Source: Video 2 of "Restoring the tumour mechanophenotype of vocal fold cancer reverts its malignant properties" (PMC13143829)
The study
The authors compare patient-derived vocal fold cancer cell lines from an early (T1, mobile vocal fold) and an advanced (T3, immobile vocal fold) tumour, and ask how the stiffness and composition of the surrounding matrix and mechanical stimulation affect their behaviour.

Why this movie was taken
It belongs to a set filming T1 or T3 cells on substrates of different stiffness. Here T3 cells (line UT-SCC-103) were seeded sparsely as single cells on a very soft 0.5-kPa hydrogel coated with collagen I and fibronectin. No drug treatment is described; the methods say the medium was changed every second day. The images are unlabelled, greyscale transmitted light, with no fluorescent marker. Single panel, Incucyte ZOOM, ×10 objective, one image every 2 h for 116 h; each image is repeated over several video frames. No clock or scale bar is visible. The paper does not identify the thin curved lines in the background.

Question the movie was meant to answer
How do T3 cells behave on this soft substrate over several days, in number, shape and spreading?

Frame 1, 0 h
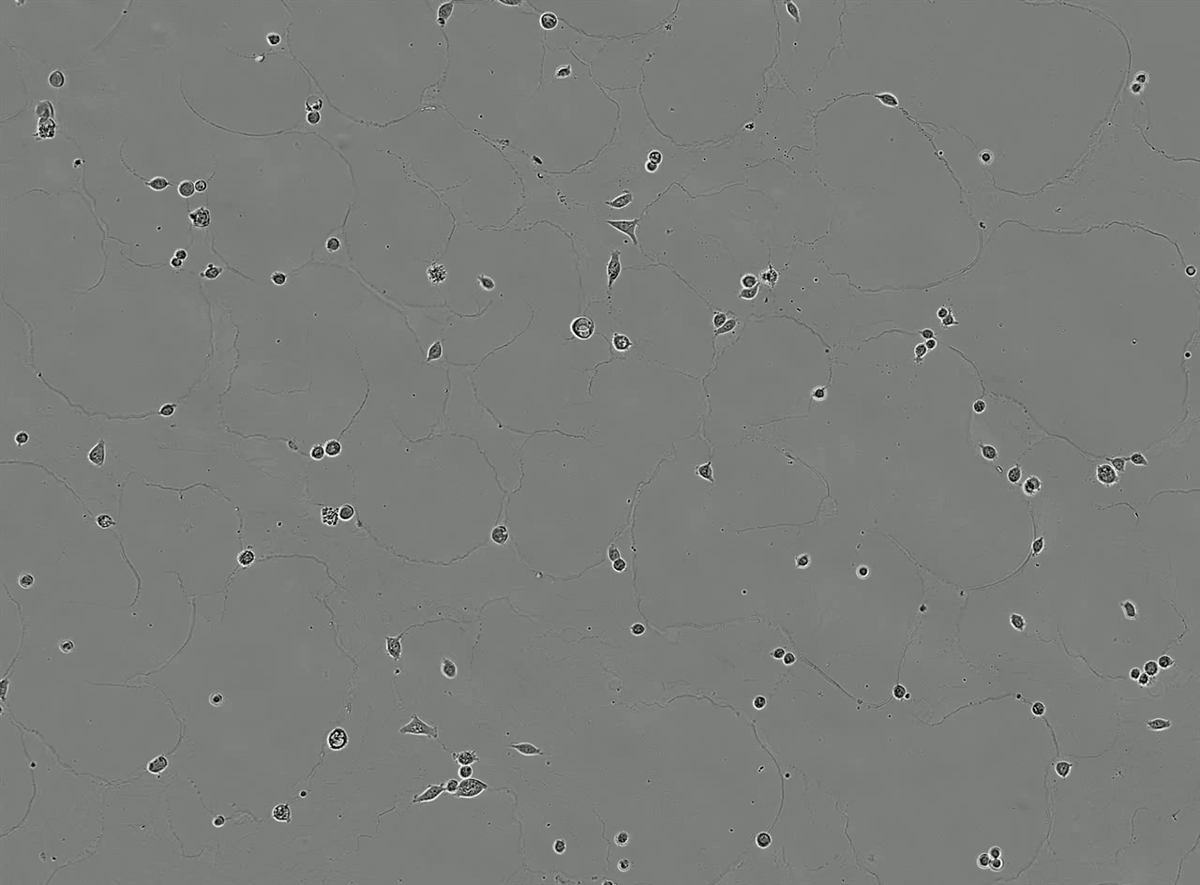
These are squamous carcinoma cells from an advanced vocal fold tumour, sitting on a gel far softer than the scarred, collagen-rich matrix such tumours often build. The cells should be able to grip its collagen I and fibronectin through integrins, which link the matrix to contractile actomyosin. In many adherent cells, a stiff matrix resists that pull, so adhesions mature, the cell flattens, and spreading supports division. At 0.5 kPa the matrix yields, so the same pull builds less tension. The experiment asks whether these T3 cells still spread, divide and survive under such weak resistance, or gather and hold on to one another instead.

At this first time point most cells are compact and rounded, with sharp refractile edges that indicate little flattening. About a quarter are spindle-shaped or angular, often with short pointed protrusions, so some adhesion and polarisation is possible here. Although seeded as single cells, about two in five already touch a neighbour in pairs or small groups, and one frame cannot tell recent division from cells that landed together. Several larger cells look knobbly or vacuolated, possibly blebbing, stressed or dying, or tight clumps. Many cells lie on the long curved lines, which are probably creases or cracks in the soft gel rather than cell processes; cells may have settled or caught there.

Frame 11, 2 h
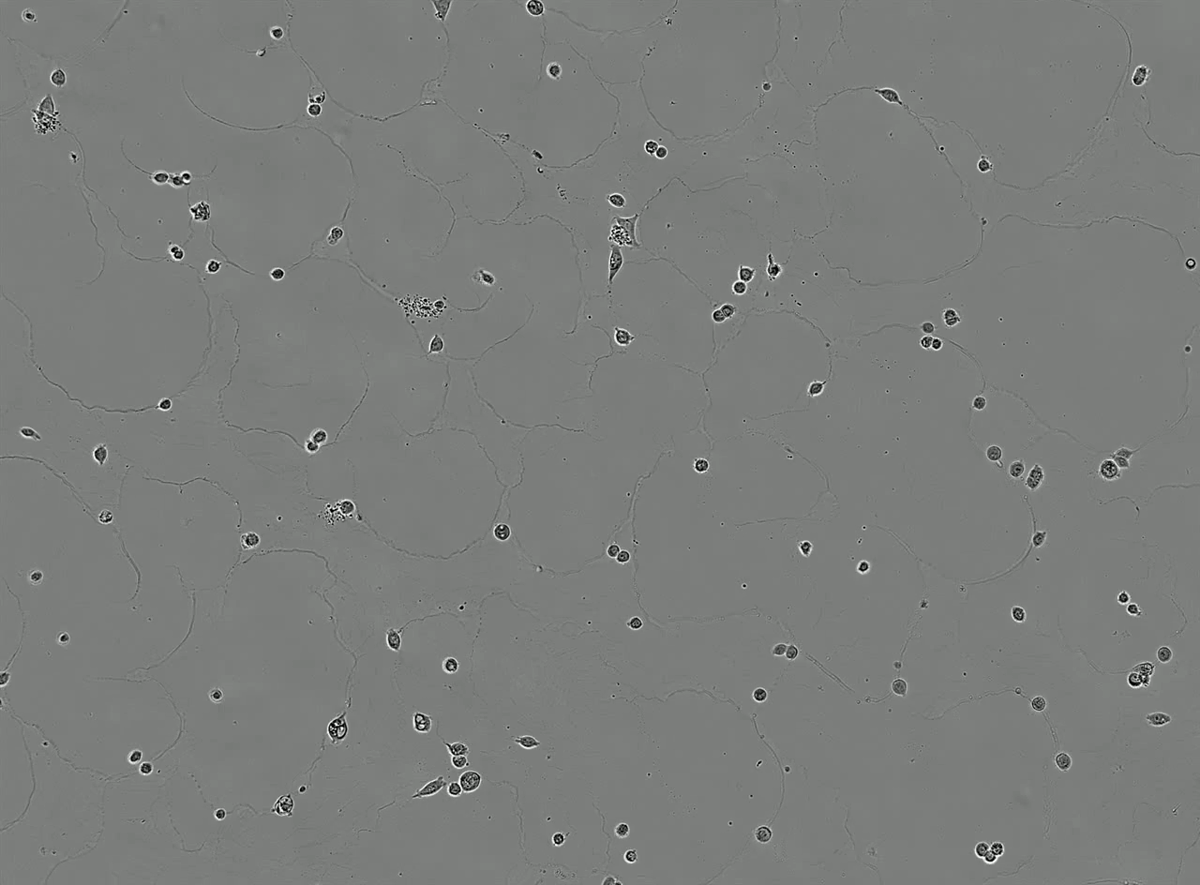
Some cells are breaking apart while others keep rounding and re-extending, so attachment on this gel looks weak and reversible in these first hours. Two of the knobbly cells noted at the start have become loose clouds of granules, one against an intact round neighbour. This favours dying cells over tight clumps, probably apoptotic blebbing followed by fragmentation, though nothing here marks the death pathway. Seeding stress or poor anchorage could be responsible. A similar granular mass now lies against a triangular cell that keeps its spread shape, and a large vacuolated cell nearby is gone; whether the two are linked cannot be told at 2 h intervals.

Among survivors, several angular or pointed cells have rounded up, probably because their adhesions gave way under their own contraction, although entry into mitosis could explain some. One oval cell is replaced by two touching smaller cells, a possible division. The curved lines persist as cells shift, supporting a substrate origin.

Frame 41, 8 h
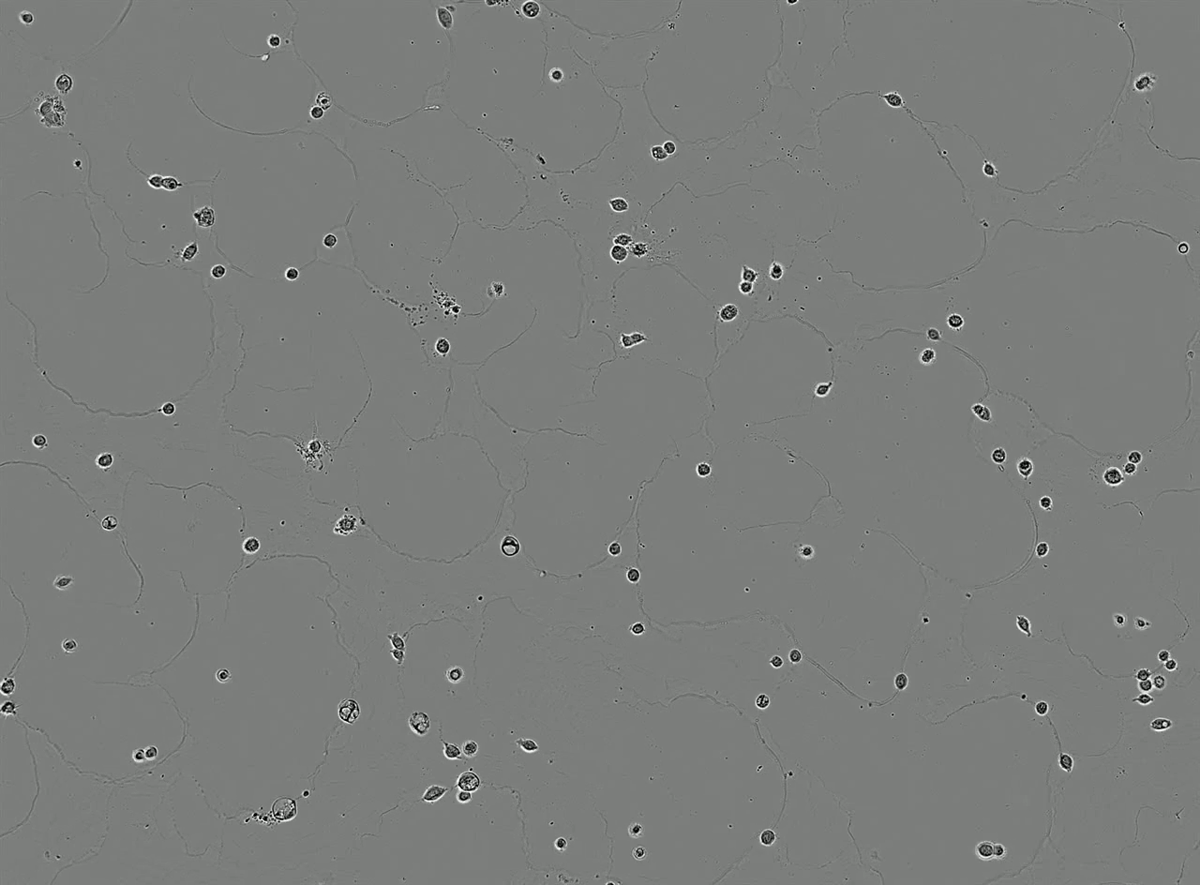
The T3 cells are interacting with one another more than they are gripping the gel: by 8 h most are still round, and shape changes run both ways, with a few round cells becoming pointed while spread or spindle cells retract. Several touching pairs have become one compact body. One such body separated into two cells again by 8 h, so at least there the merger was probably tight cohesion or stacking. Another became a granular burst around a round core, so close contact does not guarantee survival. Where a pair stays single, one cell may have engulfed the other, as detached epithelial cancer cells can do in entosis (PMC12524069).

Several large cells are meanwhile inflating with clear, rounded compartments that widen between 2 and 8 h; one at the lower left is nearly all one chamber by 6 h. Fluid-filled vacuoles and engulfed cells would look alike without labels.

A spindle cell has been replaced by two touching pointed cells, a probable division. Older granular debris is scattering or collecting against neighbours; whether they ingest it is unclear.

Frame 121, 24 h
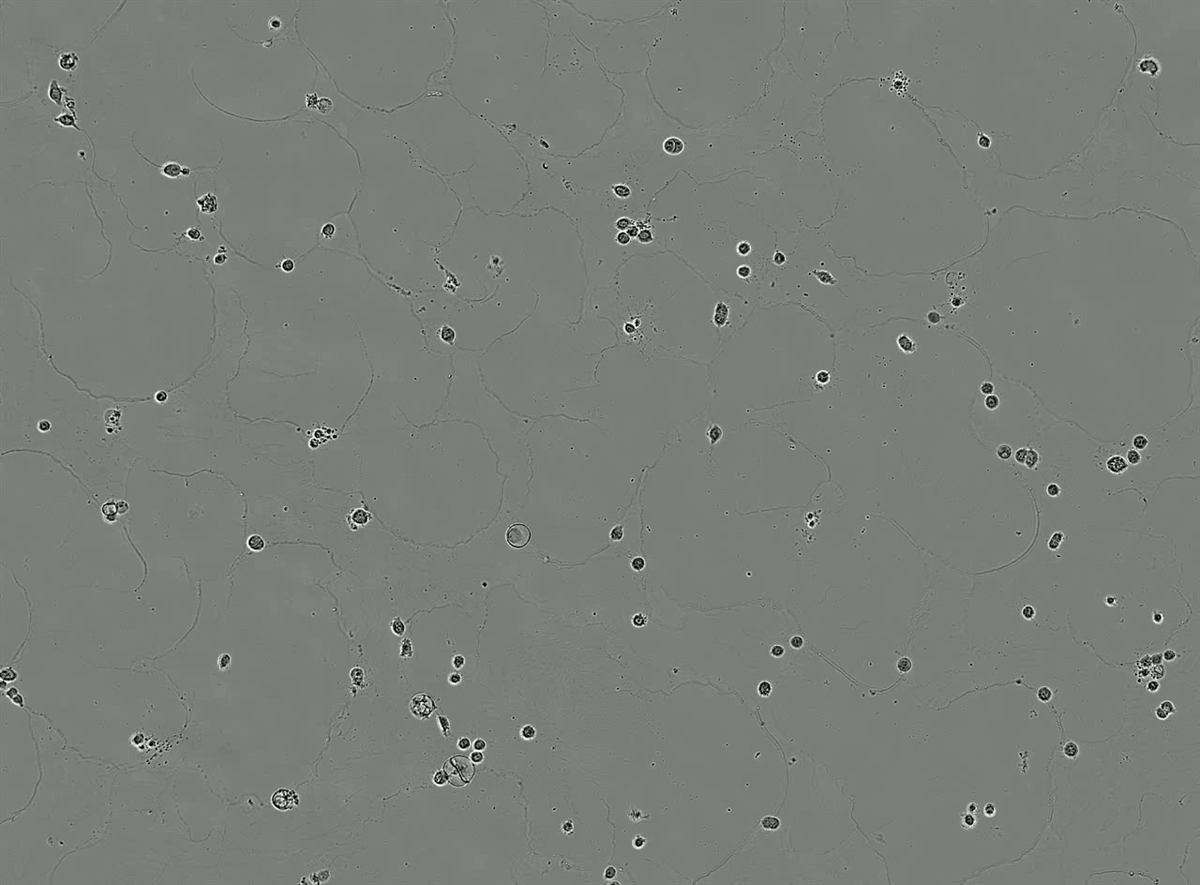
The T3 population is now turning over with little sign of net growth: cells still divide, but losses offset the gain. A round cell became two smaller touching cells by 14 h, a probable division, yet by 24 h only one compact body was visible, so fusion-like cohesion, stacking, engulfment or loss remain possible. On the right-hand arc, an oval cell became two small touching cells by 22 h, another probable division. Deaths are clearer. Spread and round cells alike broke into granules, and one member of a long-lived pair disintegrated by 20 h while its partner stayed intact, so neither spreading nor contact ensures survival.

Large vacuolated cells are swelling. One became a pale, thin-walled sphere; another's compartments gave way to one large chamber by 16 h, then it shrank to a small granular body by 18 h. This favours fluid-filled vacuoles that can fail over intact engulfed cells, although a chamber emptied after entosis would look similar.

Most survivors remain round, and small clusters persist, consistent with weak traction on this yielding gel.

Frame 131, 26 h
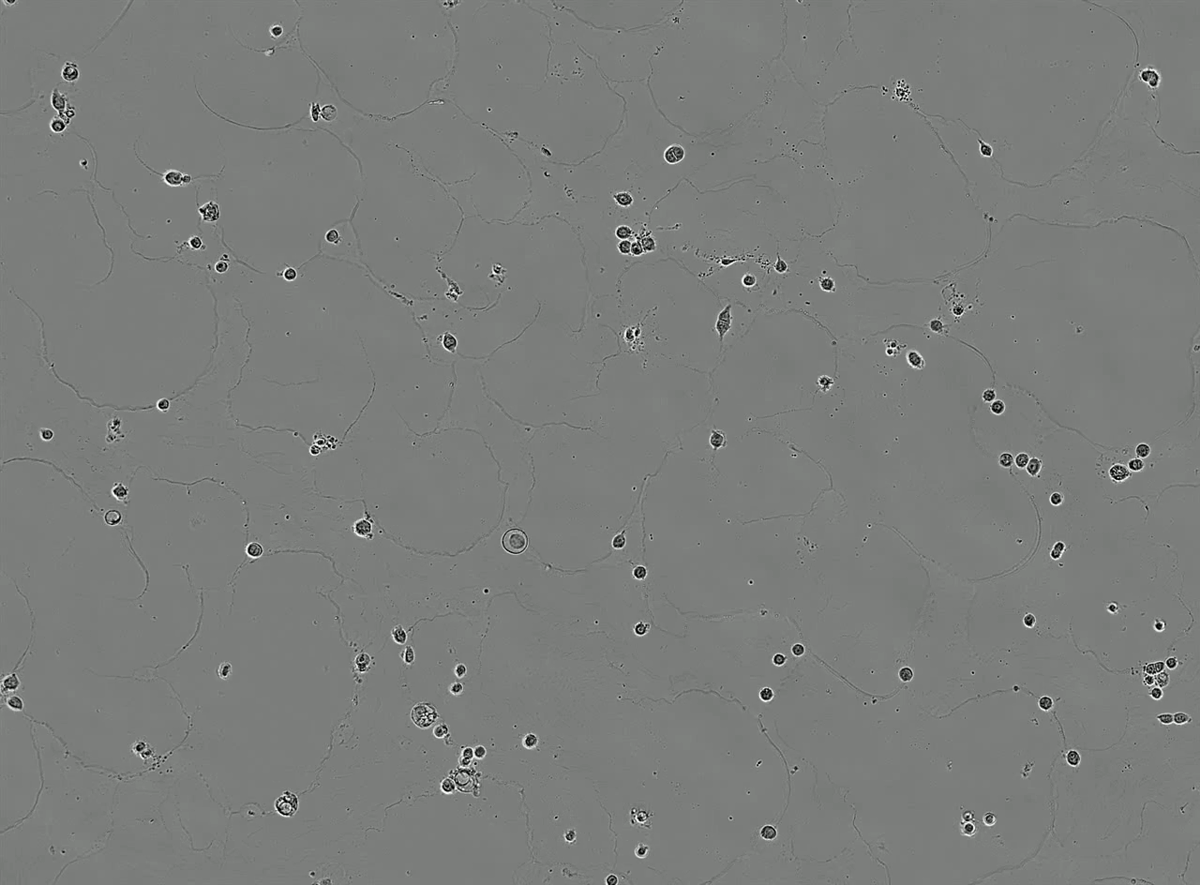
Failure of vacuolated cells continues: the large multi-chambered cell beside several small round neighbours has collapsed into a granular mass by 26 h, while those neighbours remain intact. This matches the earlier swelling-then-collapse and again favours fragile, fluid-filled vacuoles, probably with membrane rupture, though it does not exclude entosis. The thin-walled sphere still persists, so swelling need not end in immediate rupture.

Elsewhere, one round T3 cell has given way to a streak of fragments, and another compact body now appears as an intact oval cell beside granules. The latter could be a stacked pair that lost one member, or a division with one daughter dying.

Adhesion is still possible: an oval cell has stretched into a spindle with pointed ends, and two touching cells have elongated, while a spread cell has rounded up. Most cells stay round, so the soft gel permits traction, but polarised spreading remains uncommon and probably unstable.

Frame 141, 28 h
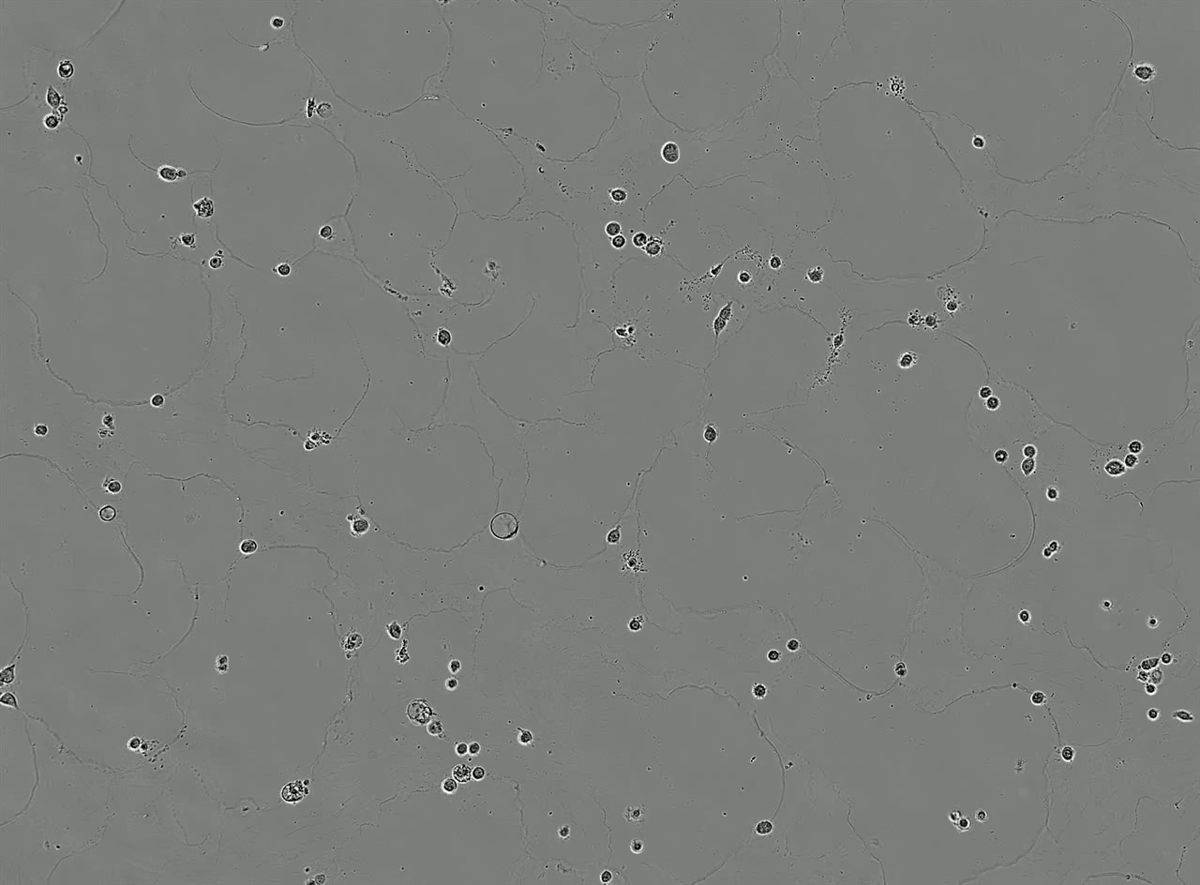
The T3 cells' contacts and adhesions are both being remade within two hours, which suggests that neither is firmly fixed on this gel. The two elongated touching cells have parted: one is now round, the other still a spindle. A compact group of four has split into two pairs, and in a row of three the middle cell has left one neighbour and stays against the other. Two teardrop cells have rounded, while others have become angular or triangular, so some traction persists without building up across the population.

Death continues in parallel. A single round cell has burst into granules, and a blebbing cell has probably become the streak of fragments nearby. The thin-walled sphere has enlarged and cleared further, which fits continued water entry, perhaps from failing volume control. Two small cells have shrunk to dense cores, probably dying. One round cell now looks two-lobed, a possible division, but stacking or fragmentation could look the same.

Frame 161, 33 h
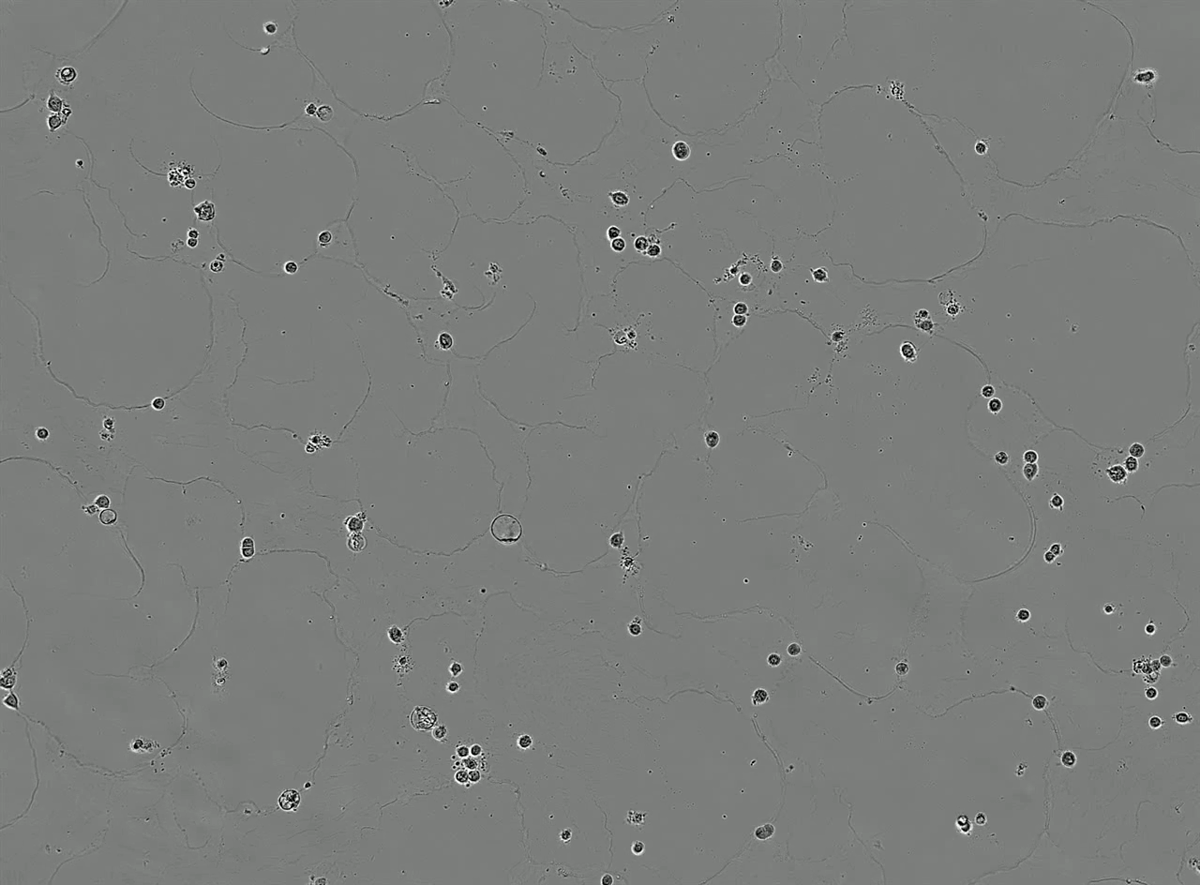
Death continues at 33 h, and T3 cells keep giving up elongated shapes rather than building stable spreading. The large spindle is replaced by two touching round cells by 31 h. This looks like division, but the spindle grew out of a body that formed when two touching cells merged in the first hours, and it showed two lobes again around 18–22 h, so an old pair letting go is more likely. A round cell becomes two-lobed by 33 h, possibly dividing. A two-lobed body from 28 h is single and round again, so that shape alone is not proof of division.

An elongated cell breaks up progressively through 31 h into a granular cluster, and a small spindle becomes fragments. In one group, the remains of a vacuolated cell disperse while four round neighbours close in around them by 31 h and stay intact. Low traction or passive settling could gather cells this way; whether they take up debris is unclear.

A teardrop cell rounds up, and an angular cell becomes round and knobbly, probably blebbing as adhesion fails. The thin-walled sphere widens only slowly, its projected area up by roughly a tenth since 28 h, so water entry may have slowed but has not stopped.

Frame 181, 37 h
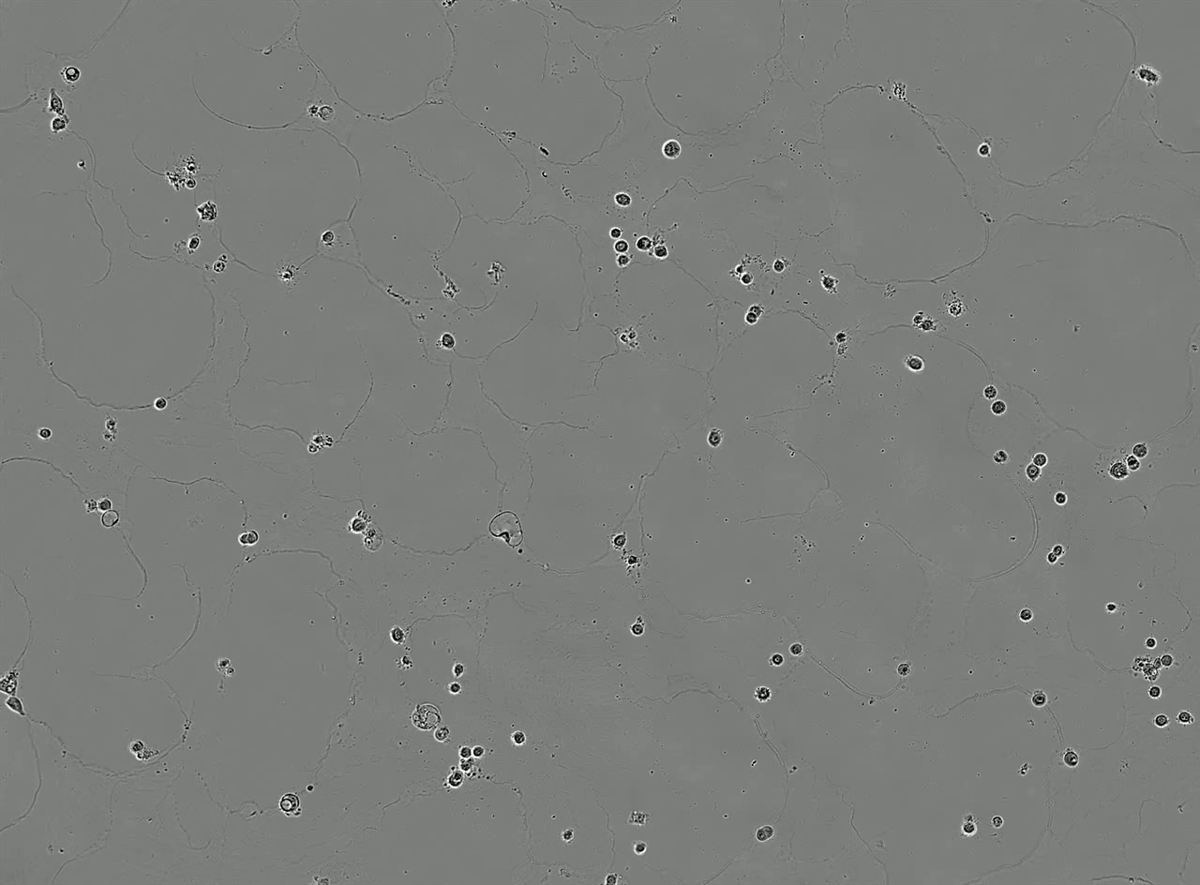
The vacuolated T3 cells are still swelling as their shape gives way. The thin-walled sphere, taut at 33 h, has lost its round outline by 37 h and folds around a dense remnant at its edge. Its projected area is nevertheless about a quarter larger than at 33 h, so it is still expanding or flattening rather than simply deflating; a weakened cortex or a tether at the remnant could distort it. Two other vacuolated cells now show fewer, larger chambers. Compartment fusion could do this, although the rounded core inside one keeps engulfment possible.

Turnover continues without clear net growth. A pair becomes three touching round cells by 35 h, a probable division, while a single round cell breaks into granules by 35 h. Another round cell disappears by 35 h without obvious debris nearby, so weak anchorage may have let it detach. In two groups, two neighbours become one body, by cohesion, engulfment or loss. A two-lobed body turns on its axis, which fits loose gripping of the gel. Most other survivors stay round and nearly in place, with no broad move toward spreading.

